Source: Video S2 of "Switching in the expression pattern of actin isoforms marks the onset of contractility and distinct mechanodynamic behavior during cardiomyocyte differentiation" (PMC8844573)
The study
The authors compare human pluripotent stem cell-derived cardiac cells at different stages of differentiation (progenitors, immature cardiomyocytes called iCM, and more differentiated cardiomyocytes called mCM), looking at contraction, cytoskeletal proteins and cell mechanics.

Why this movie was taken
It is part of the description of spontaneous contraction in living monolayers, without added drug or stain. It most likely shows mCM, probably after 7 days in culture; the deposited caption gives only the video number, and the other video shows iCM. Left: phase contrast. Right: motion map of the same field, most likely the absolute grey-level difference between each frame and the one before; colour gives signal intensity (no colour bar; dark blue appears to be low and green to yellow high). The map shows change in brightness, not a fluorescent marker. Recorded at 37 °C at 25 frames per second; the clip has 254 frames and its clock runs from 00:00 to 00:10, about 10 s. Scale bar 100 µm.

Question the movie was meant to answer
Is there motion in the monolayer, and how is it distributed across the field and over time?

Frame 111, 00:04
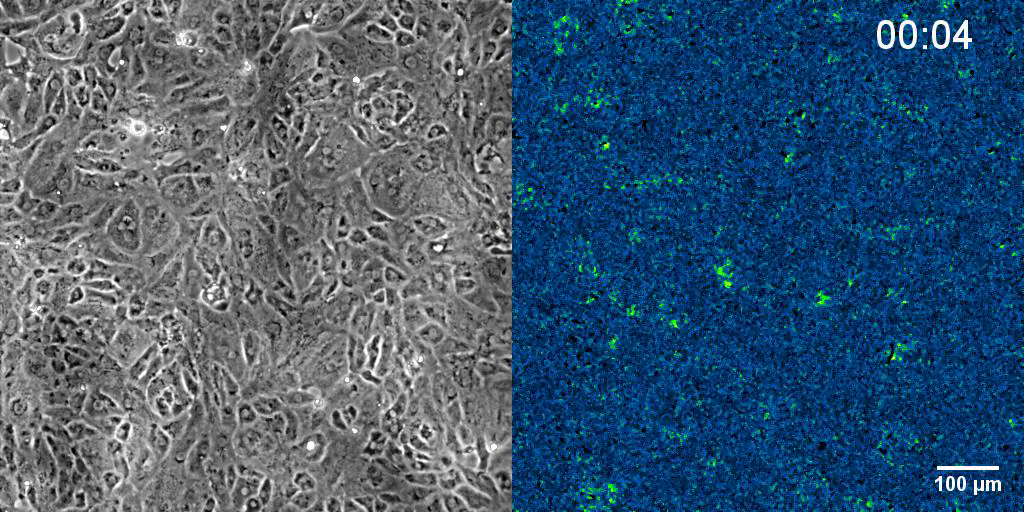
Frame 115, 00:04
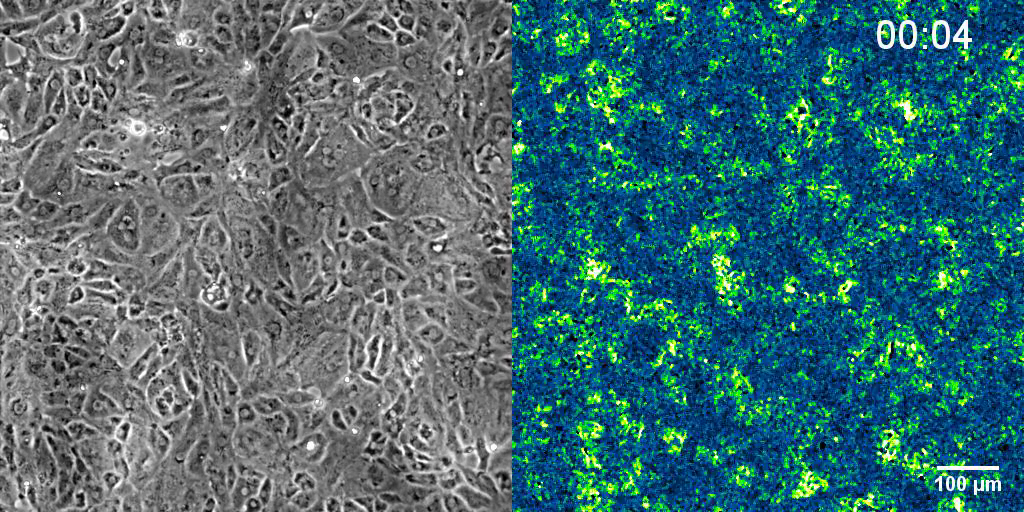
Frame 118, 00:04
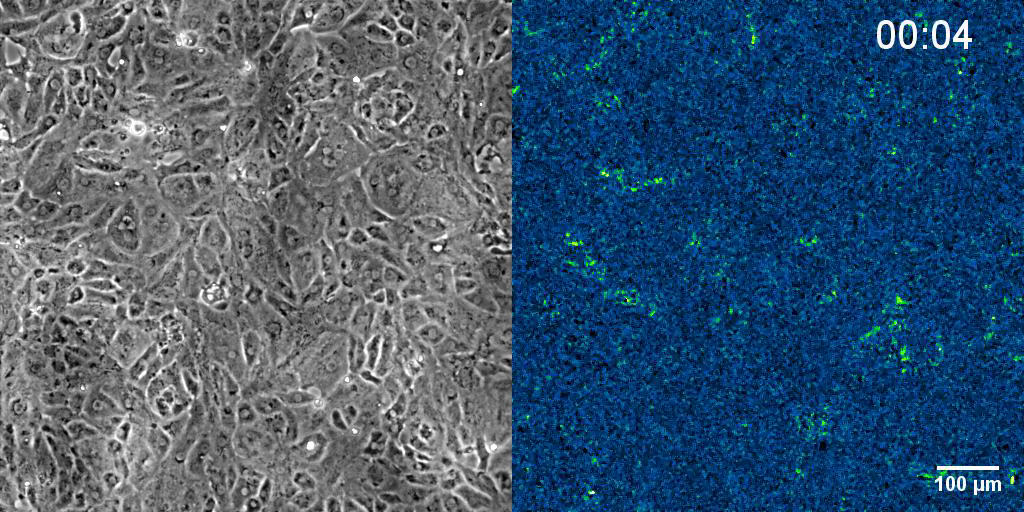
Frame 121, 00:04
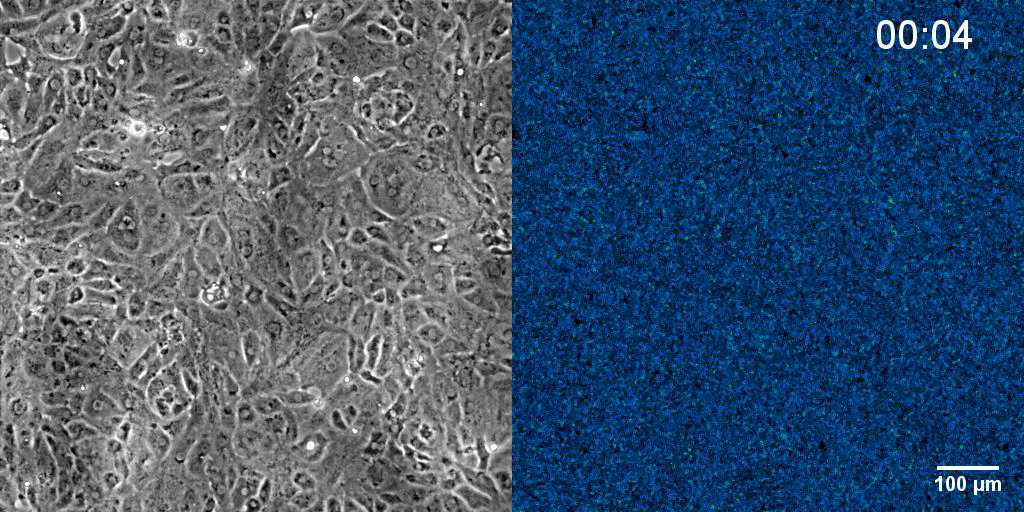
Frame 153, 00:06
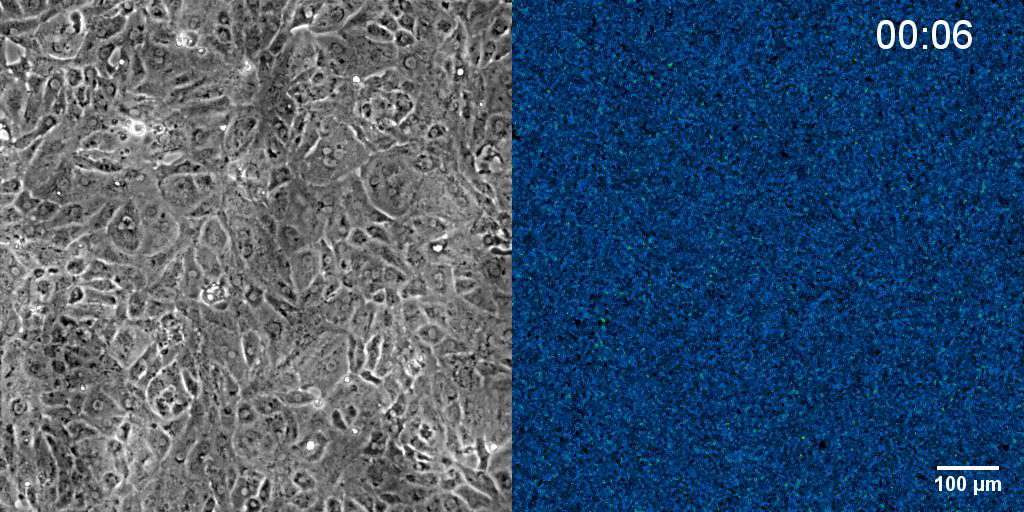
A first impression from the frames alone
The narrow row that finishes shortening late and the strip that finishes relaxing late are apparently the same cells. The notes treat the 'narrow row' (late in shortening) and the '100 µm strip' (late in relaxation) as separate. In the close-ups they fall on the same place: it is still moving at the end of shortening in frames 111, 180 and 249, and at the end of relaxation in frames 116-118, with a trace in 188. A second small patch also appears at both ends (frames 41, 111, 180 and 249, and again 118). The first weak motion of beat 2 (frame 106) includes one end of the strip. These cells may therefore keep moving longer at each phase than their neighbours. That would suggest a local, lasting difference in contraction kinetics, such as slower myosin, longer calcium or a softer mechanical surround. A threshold effect could mimic it: strongly contrasted cells rise above the noise first and sink below it last.

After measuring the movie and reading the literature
One cell strip starts relaxing slightly late
In one field of beating human heart cells, one strip about 140 µm long reached the midpoint of its relaxation motion about 20–30 ms late in 3 of 3 complete beats, but it did not shorten unusually late, and its measured displacement had mostly caught up by the end of relaxation.

The sheet beats about every 2.8 s; each beat gives a burst of shortening motion, a lull and a burst of relaxation motion. The reader proposed that a row still moving at the end of shortening and a strip still moving at the end of relaxation are the same cells, and so contract more slowly.

The test the reader named as decisive went mostly against that. In normalised phase-contrast displacement the strip shortens at an ordinary time (percentiles 40-68). It leaves its plateau late in 3 of 3 complete beats (percentile 82-84), is near ordinary at half height (58-69) and ordinary at 30% (32-46). These are not cells that are slow throughout.

The places do coincide, loosely. Late-shortening and late-relaxing pixels overlap about 3-5 times more than chance, but the strip is 1 of 13 such patches, and the shared pixels sit at the 94th percentile of peak motion. Across the field the link falls from 0.37 to 0.11 once peak motion is removed. Lateness in shortening is therefore mainly visibility, with a small unexplained excess.

One part survives in the motion map. Half of the strip's relaxation motion is reached 20-24 ms later than in amplitude-matched windows, in 3 of 3 beats, and its peak falls one or two frames after the field's. A noise threshold does not shift a peak. Only 0 of 93 and 1 of 83 non-overlapping windows were as late in all three beats, though the strip was picked because it looked late. The last 10% is not secure after noise correction.

What causes this is untested. The strip is unchanged or slightly lengthened at first, then shortens along its length by about 2%, half or more of it after the field has turned over. With the displacement result, this suggests that it lets go late but fast. That fits unequal cells pulling on each other on a rigid base, but the timing of its peak strain is unremarkable (60-70th percentile), and a quick final movement could by itself weight a speed map late. The left panel is compressed and runs about one frame behind the map.

The source paper reports field averages and calls these cultures more synchronous; it plots no local timing. The nearest opened paper, PMC9299844, already shows synchronous onset followed by beat-constant local differences over about 100 µm despite uniform action potentials. What remains new is small: one strip, one field, three beats, with relaxation and shortening times almost unrelated across the field (rho 0.18). The iCM movie could not serve as a control.

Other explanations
1. Threshold or amplitude effect as the whole account. For: ordinary shortening; overlap pixels at the 94th percentile of motion; corrected R90 ordinary. Against: the relaxation peak is 1-2 frames later and R50 is late against amplitude-matched windows. About 20%.
2. Pixel-difference non-linearity, or a fast late recoil weighting the map: the map measures speed and contrast, so a large quick final movement gives a late R50 without a longer contraction. For: displacement catches up by 30% height. Against: displacement also leaves its plateau late in 3 of 3 beats. About 15%.
3. Intrinsically slow cell (myosin, calcium, action potential). For: fixed site, late start of relaxation. Against: normal shortening, normal end of relaxation, S50 and R50 barely related across the field (rho 0.15-0.18). No direct data. About 10%; not excluded.
4. Conduction delay. Against: S50 ordinary. Under 3%.
5. Drift, focus or repeated frames. Against: flat map baseline 163-165 between beats, no identical frames. Under 2%.

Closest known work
PMC9299844 (opened, passages): hiPSC-cardiomyocyte monolayers on rigid substrates start almost together, then adjacent 100 µm squares differ in contraction shape and duration, constant from beat to beat, despite uniform action potentials; absent in single cells, detached sheets and soft gels; modelled as coupled cells of unequal calcium, some shortening while others stretch. Same: size scale, synchronous start, beat-locked local timing. Differs: other lines, 100 fps, duration and peak number mapped. Left as new: only that one strip here has late relaxation midpoint with ordinary shortening, and that the two timing maps are nearly unrelated in this field. Not opened (abstract only): PMC7511828 (motion vectors in hiPSC-CM sheets), PMC8886216 (beating-cell video analysis), PMC5805275 (MUSCLEMOTION).

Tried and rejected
Signed map: rejected; signal rises with both brightening and dimming. Late shorteners are late relaxers in general: rejected; S90 v R90 rho -0.02 to -0.03, S50 v R50 0.15-0.18, S90 v R50 -0.13 to -0.26. Whole-cycle slowness of the strip in displacement: rejected. Strip as an outlier in time of peak local strain: rejected; 60-70th percentile, and about 20% of the area peaks late in 3 of 3 beats. Time of peak displacement of the strip: inconsistent (9, 7, 7 frames; percentile 67, 12, 48), because the plateau is flat. Frame 106 as early motion of the strip: not supported. iCM movie as control: unsuitable. Positive control: the same R50 map picks out the late patch near (380,310) seen by eye in frame 118.

